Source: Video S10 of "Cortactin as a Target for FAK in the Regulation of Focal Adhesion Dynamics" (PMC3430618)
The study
The authors put GFP-tagged normal or mutant FAK back into mouse embryo fibroblasts that lack FAK, add normal or mutant forms of cortactin, an actin-binding adaptor protein, and film focal adhesions (integrin-based attachment sites) and cell movement.

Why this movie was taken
It is one of a set combining different FAK and cortactin versions. Here the FAK-null fibroblasts stably express kinase-inactive GFP-FAK ("KD", R454; green, used as the marker of focal adhesions). They were transiently transfected with RFP-cortactin 3YE (red), in which three tyrosines are changed to glutamic acid to imitate phosphorylation; red level may differ between cells. Cells were sparse on fibronectin-coated glass, serum starved, then given growth medium with 50 ng/ml EGF. Single merged panel, live spinning-disk confocal, 60X objective, one image every 2 min for 1 h. No clock or scale bar in the frames.

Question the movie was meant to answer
In cells with kinase-inactive FAK and this cortactin mutant, where is each protein found, how long do individual focal adhesions last, and how much do the cells move?

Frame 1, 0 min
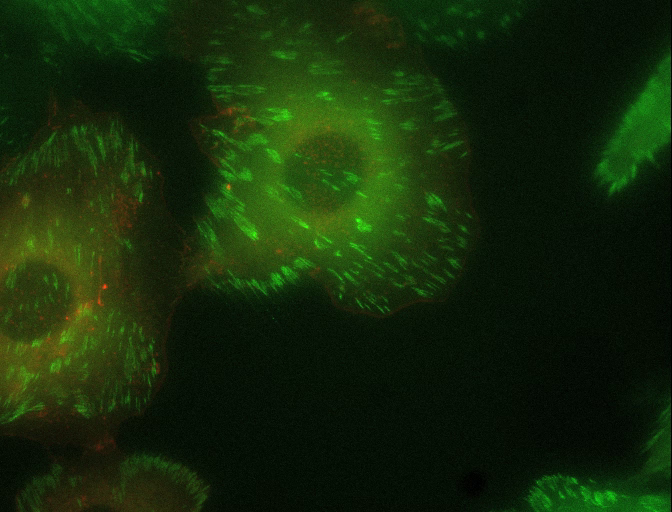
These fibroblasts grip fibronectin through integrins, which talin, paxillin and other proteins couple to contractile actin bundles in focal adhesions. FAK docks there through its C-terminal targeting domain and, with Src, normally phosphorylates partners that promote adhesion turnover. Cortactin supports Arp2/3-branched actin in protruding edges and is a target of tyrosine phosphorylation. With R454 as the only FAK, the experiment asks whether phosphomimetic 3YE cortactin can stand in for missing kinase signalling and let adhesions disassemble and cells move under EGF.

At the start, the cells are broadly spread and heavily anchored. Kinase-dead FAK still reaches adhesions: elongated plaques crowd the margins and also lie beneath the nuclei, over a diffuse cytoplasmic pool, so targeting does not require catalytic activity. Many plaques align toward the nearby edge, as expected if actomyosin pulls on them. Cortactin 3YE instead marks thin cell borders, ruffle-like patches and scattered puncta, probably endosomes or actin clusters, with little obvious enrichment in the plaques. In the left cell, a thin cortactin-bearing lamella extends beyond the outermost adhesions toward its neighbour. Cells at the far right show little cortactin signal and may serve as low-expressing comparisons. Plaque lifetime and migration cannot be judged yet.

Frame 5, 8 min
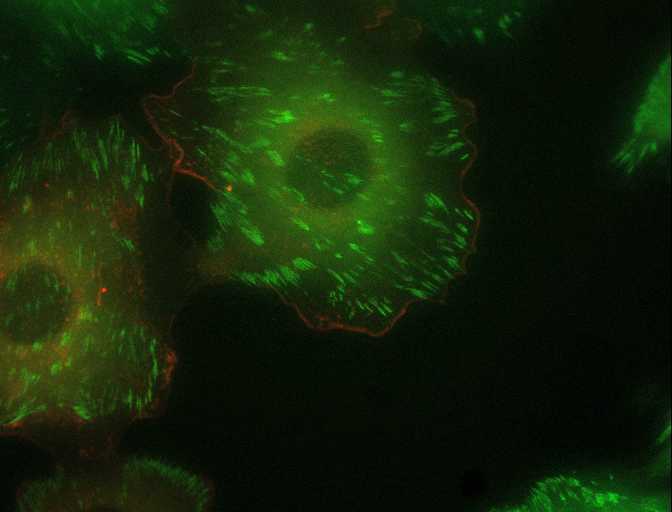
The central cell switches from quiet borders to active protrusion on several fronts, so kinase-dead FAK does not prevent lamellipodia from forming. Its ruffle facing the left neighbour unfolds from about 4 min into a broad sheet. The lower margin advances and the outer margin becomes scalloped, while cortactin 3YE concentrates into a continuous rim, strongest by 6-8 min. This fits EGF receptor signalling through Rac to Arp2/3, with cortactin stabilising the new branched actin, although EGF timing is not shown. The left cell also builds a cortactin-rich ruffle at its lower corner.

Adhesions change less. Most plaques beneath the nucleus and cell body persist for all 8 min, so protrusion is outrunning disassembly there. Plaques on the concave side weaken and shift inward, more than the mild overall dimming would explain, probably through local release or sliding under tension. The cortactin-poor cell at the far right withdraws its tip and the plaques there move inward with it, so they probably slide under contraction rather than hold their ground. The central nucleus barely moves: this is spreading, not yet migration.

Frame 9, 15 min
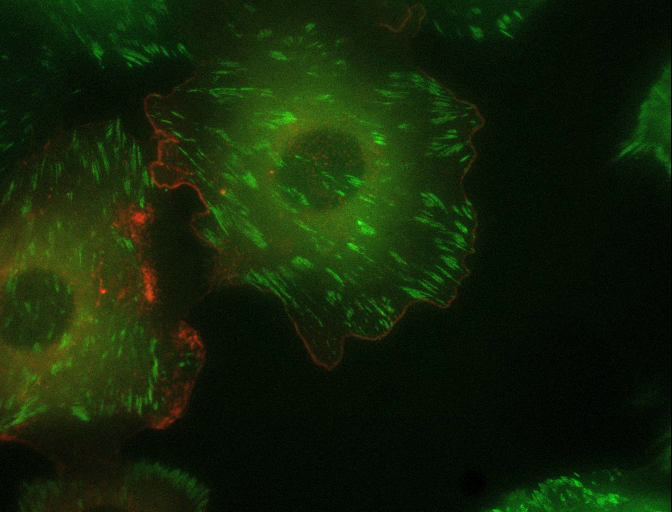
Actin assembly now shifts toward the left cell, which builds a new adhesive front. Its lower corner bulges out from 8 to 15 min into a lobe filled with cortactin 3YE, and small FAK-positive spots appear inside by 12-15 min, ahead of the older plaques, which stay put. Kinase-dead FAK therefore still enters newly forming adhesions. The same cell also gathers cortactin into two patches behind its thin lamella, brightest at 15 min. These are probably dorsal ruffles, although macropinocytic or other actin clusters could look alike.

The central cell narrows its lower front into a pointed lobe that keeps advancing with a thinner cortactin rim, while a small new protrusion opens in the concave margin. Plaques behind the lobe become longer, more oblique streaks, suggesting remodelling along a new line of tension. Many others under the cell body and outer margin last throughout, so their lifetimes exceed 15 min. The nucleus drifts only slightly over them, so net migration remains small.

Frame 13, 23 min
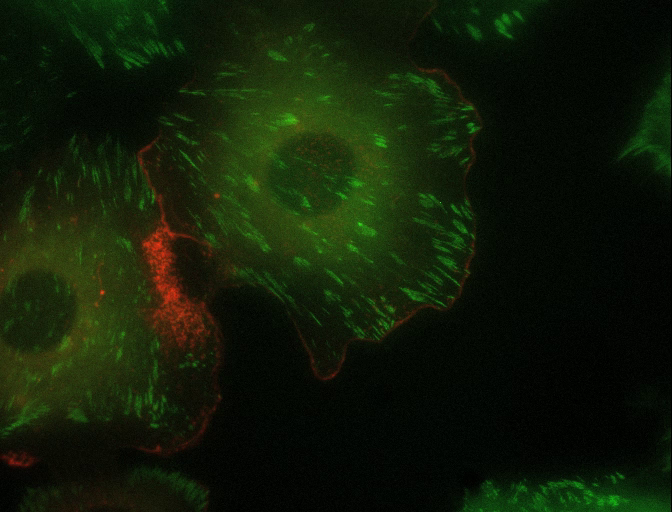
Branched-actin assembly in the left cell now gathers into one large structure. Its two cortactin 3YE patches lengthen and, by about 19 min, join a third from the back of the new lobe; by 23 min they form a broad, meshwork-like band almost free of FAK plaques. This texture makes my earlier dorsal-ruffle reading less secure: a travelling actin wave or a podosome-like array near the substrate also fits, and one optical plane cannot decide. Beyond the band, the lobe keeps expanding while its interior loses cortactin, leaving a thin rim. Its adhesions persist, and a few small new ones appear near the lower corner.

The central cell withdraws the upper part of its sheet, while its lower border extends to meet or overlap the left cell's band. Most large central plaques persist, many now lasting over 23 min, and the nucleus drifts only slightly. The lower-right cell also advances, with no obvious cortactin 3YE, so protrusion here does not require strong expression of the mutant.

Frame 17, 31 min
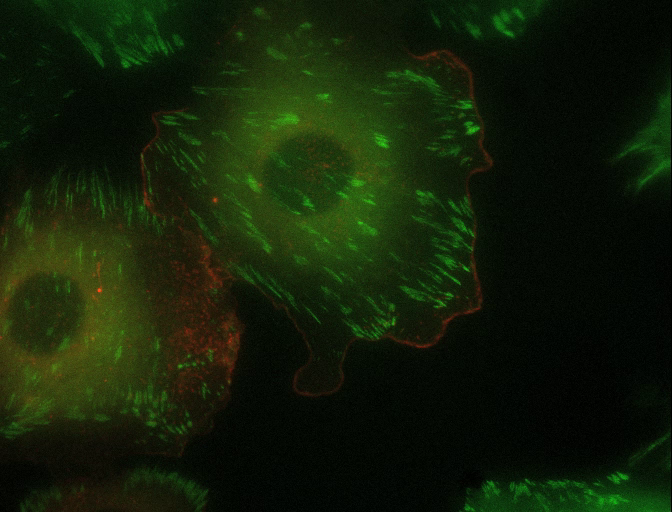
The left cell dismantles its large branched-actin structure. The cortactin 3YE band widens at 25 min, breaks up toward the front from 27 min and is mostly scattered puncta by 31 min, while the adjacent edge advances. This brief, outward-spreading behaviour favours an actin wave or dorsal ruffle over a stable podosome array, and shows that imitating phosphorylation does not lock cortactin in place. The small FAK-positive adhesions beside the band persist, so they do not depend on it.

The same cell also becomes more polarised. Many older plaques beneath its lower body fade, losing about half their area since 23 min while the central cell's change little, so kinase-dead FAK still permits local adhesion loss. Its lower corner loses its cortactin rim and draws back, its upper margin retracts with its fringe of plaques shifted inward, probably by sliding and partial turnover, and its nucleus moves modestly toward the advancing side.

The central cell swells its pointed lobe into a knob whose head carries no adhesions, with only faint FAK spots left across its neck, and gains plaques in a reopened protrusion facing its neighbour. Many of its central plaques now exceed 31 min, and its nucleus barely moves.

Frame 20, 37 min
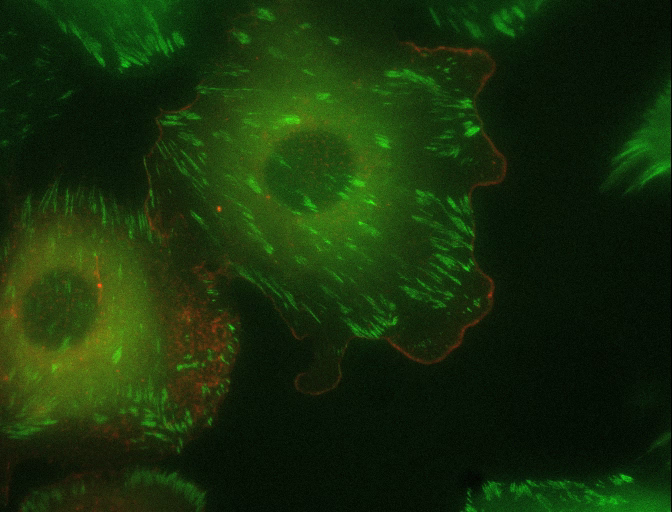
The left cell converts its protrusion into an attached front. As the cortactin 3YE wave disperses into puncta, the edge slows nearly to a stop, and a row of small kinase-dead FAK-positive adhesions appears just behind it at 33 min, multiplying and lengthening by 37 min. Actin flowing back from the edge probably engages new integrin clusters, which mature under tension, so adhesion assembly works without FAK catalysis. The cell also starts to translocate: its nucleus moves toward this front, while the upper fringe of plaques shifts inward with the retracting margin, still largely intact. That looks more like sliding under contraction than dissolution.

The central cell pushes out three separate lobes along its outer margin, each with a thin cortactin rim, and tiny FAK spots appear in the upper and lower ones. The large plaques behind them stay in place, many now older than 37 min. The head of its knob, still without adhesions, shrinks slightly, as expected for a poorly anchored protrusion, while FAK spots strengthen along one side of the neck. Its nucleus hardly moves.

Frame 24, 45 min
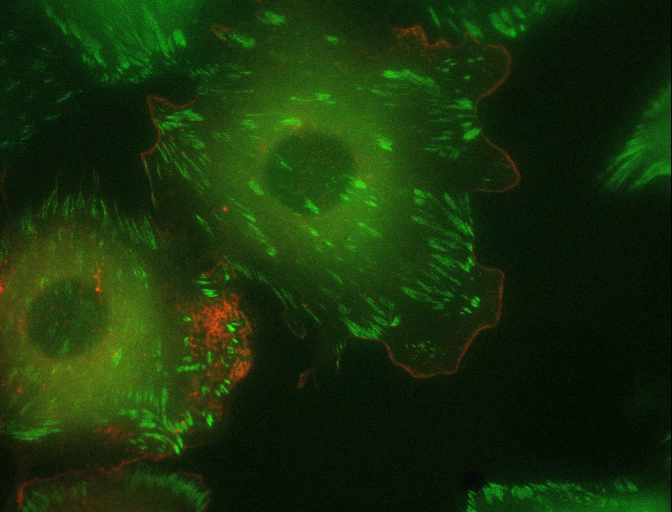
The left cell starts a second round of branched-actin assembly, now on an anchored front. Its scattered cortactin 3YE condenses from 41 min into a dense meshwork among the small adhesions, brightest at 43-45 min, and the stalled edge pushes past the row of plaques by 45 min. Recurrence at the same front suggests an excitable actin network, though a dorsal ruffle remains possible. The kinase-dead FAK plaques persist and several enlarge, so the actin burst neither needs nor triggers their disassembly. The nucleus continues its slow drift toward this front.

The central cell shows what anchorage may do for a protrusion. The adhesion-free head of its knob collapses from 39 min to a shrivelled remnant, while the side of the neck that carries FAK spots stays as a small anchored point. The upper and lower lobes extend as small FAK spots accumulate inside. The middle lobe also advances with few adhesions, so attachment probably stabilises protrusions rather than starting them. Many central plaques now exceed 45 min, and the nucleus scarcely moves: the cell remodels its edges without translocating.

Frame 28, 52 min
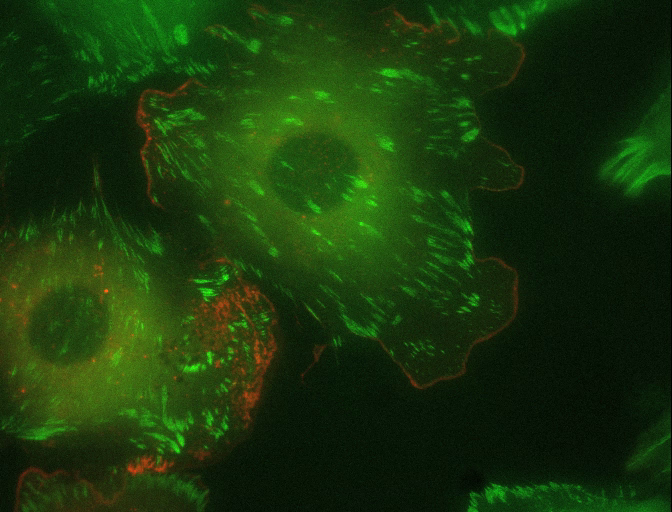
The left cell turns its second branched-actin burst into edge advance. The cortactin 3YE meshwork spreads outward and down the front from 46 min, thins behind, and by 50-52 min forms a band close to the edge, which has moved well past the older row of plaques. This repeats the first wave's outward path. Small kinase-dead FAK spots appear in the new territory, while the older adhesions mostly persist behind it, so adhesions form without being cleared. A cortactin-lined ring at 48 min and dark round holes at the rear by 52 min may be macropinosomes, which would favour ruffling, though a basal wave is still possible. At the opposite, retracted margin, the fringe of plaques draws out into a long FAK-positive spike with plaques converging on it, as expected where a contracting edge is still held by an anchor. A second cortactin-rich band forms along the border with the cell below. The nucleus barely follows.

The central cell reactivates the margin facing away from its lobes: a thick cortactin rim builds from 48 min and pushes slightly beyond its plaques. The upper and lower lobes still creep outward, but the middle one narrows even as small FAK streaks appear near its tip, so new adhesions do not by themselves keep a lobe growing. With opposing fronts active, many central plaques now older than 52 min and a nearly fixed nucleus, it spreads rather than migrates.

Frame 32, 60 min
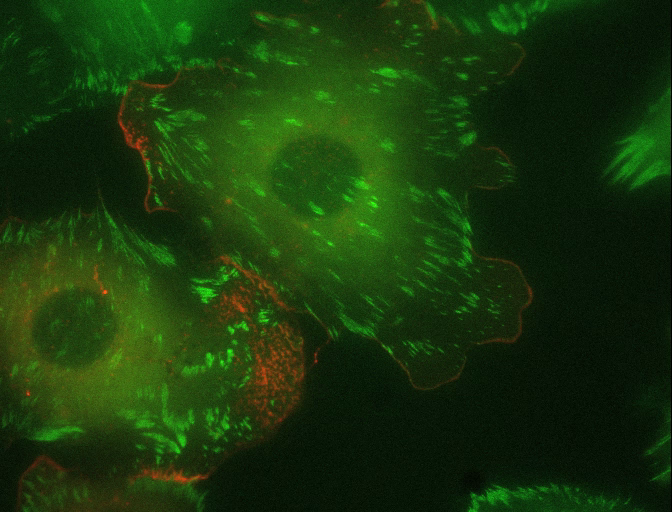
The left cell keeps driving its front with the second branched-actin wave. The cortactin 3YE meshwork splits by 56 min: a smaller part stays among the inner adhesions, while the larger part crosses the outer adhesions and fills new lamella by 58-60 min. The edge gains roughly a third of a nuclear diameter, and the nucleus only inches after it. The kinase-dead FAK plaques stay behind almost in place, so protrusion again outpaces adhesion renewal.

The central cell shifts protrusion to its reactivated margin, which bulges well past its plaques behind a cortactin rim until it meets the neighbour above. Cortactin fades from its upper and middle lobes, and the middle one draws back slightly although FAK streaks multiply at its tip. The lower lobe extends on just one side, perhaps because the fronts compete for membrane or Rac activity.

Many plaques beneath its nearly stationary nucleus last close to the whole hour, a minimum lifetime because filming ends. Here, 3YE accompanies vigorous protrusion but little translocation; one movie alone cannot say whether it speeds turnover at all.

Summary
Integrin adhesions anchor these fibroblasts to fibronectin and carry actomyosin tension, while Arp2/3-branched actin, the network cortactin supports, pushes their edges outward. Here the two activities were only loosely coupled. At 0 min the cells were broadly spread, with kinase-dead FAK in many plaques. By 8-15 min cortactin 3YE lined new lamellipodia, consistent with EGF signalling, though EGF timing is not shown.

The left cell built a cortactin-rich front. A first meshwork assembled by about 23 min and dispersed by 31-37 min, when small FAK-positive adhesions anchored the new lamella and many older plaques beneath the lower body had faded. A second condensed at 41-45 min and swept past those adhesions by 60 min. The front advanced about one and three-quarter nuclear diameters, the nucleus just over half of one.

The central cell kept changing which edges protruded. It lost an unanchored knob after 37 min, extended lobes that gained adhesions, and reactivated its opposite margin after 48 min. Its nucleus drifted no more than about a quarter of its diameter, and many central plaques persisted.

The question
Localisation is clear: kinase-dead FAK marks old and newly formed adhesions plus a cytoplasmic pool, while cortactin 3YE marks protrusive rims, meshworks and puncta, with little plaque enrichment (15, 45 and 60 min). A similar four-site mimic bound FAK only weakly in other cells (PMC3245448).

Lifetimes are mostly lower limits. Of the larger plaques present at 0 min, roughly 30-50% could be followed to 60 min. Several of the left cell's first new adhesions, formed by 12-15 min, also last to the end, about 45 min.

Movement is modest: strong edge activity, slow translocation of the left cell, little of the central cell.

The companion movies point to FAK activity rather than 3YE. The same tracking followed a similar fraction for the hour with kinase-dead FAK and normal cortactin (about 30-55%), but only about 10-30% with normal FAK and normal cortactin and 8-18% with normal FAK and 3YE. The nucleus of the main transfected cell ended almost where it began in the first case and moved about one to nearly two diameters in the two with normal FAK. So 3YE shows no obvious rescue here, but this is one field per condition, and dimming and focus changes affect the counts.

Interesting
1. Cortactin 3YE meshworks recur and travel outward at one front while adhesions persist. In mouse embryonic fibroblasts, integrins can engage the matrix behind ventral actin waves (PMC3206032), which could explain the adhesions that follow the first meshwork; recurring dorsal ruffles in fibroblasts (PMC4289068) could look similar. I am confident of the recurrence, not of the mechanism. TIRF with an F-actin probe, z-stacks and acute Arp2/3 inhibition would test it.

2. The adhesion-free head of the knob collapsed while its FAK-bearing neck partly held, and the upper and lower lobes lasted as they gained spots. Attachment may stabilise protrusions rather than start them. Confidence is low to moderate, because examples are few and the middle lobe narrowed and drew back while it was gaining FAK spots. Micropatterned fibronectin with non-adhesive gaps would test it.

3. Adhesion persistence differed between neighbours with the same FAK: about 40-60% of the central cell's initial plaques could be followed for the hour, against about 7-30% in the left cell, which translocated more. Polarised contraction may release or slide adhesions without FAK catalysis. Confidence is moderate for the difference and low for the cause, since sliding plaques are harder to follow and only two cells are compared. Tracking many cells with a second adhesion marker, with and without myosin inhibition, would test it.

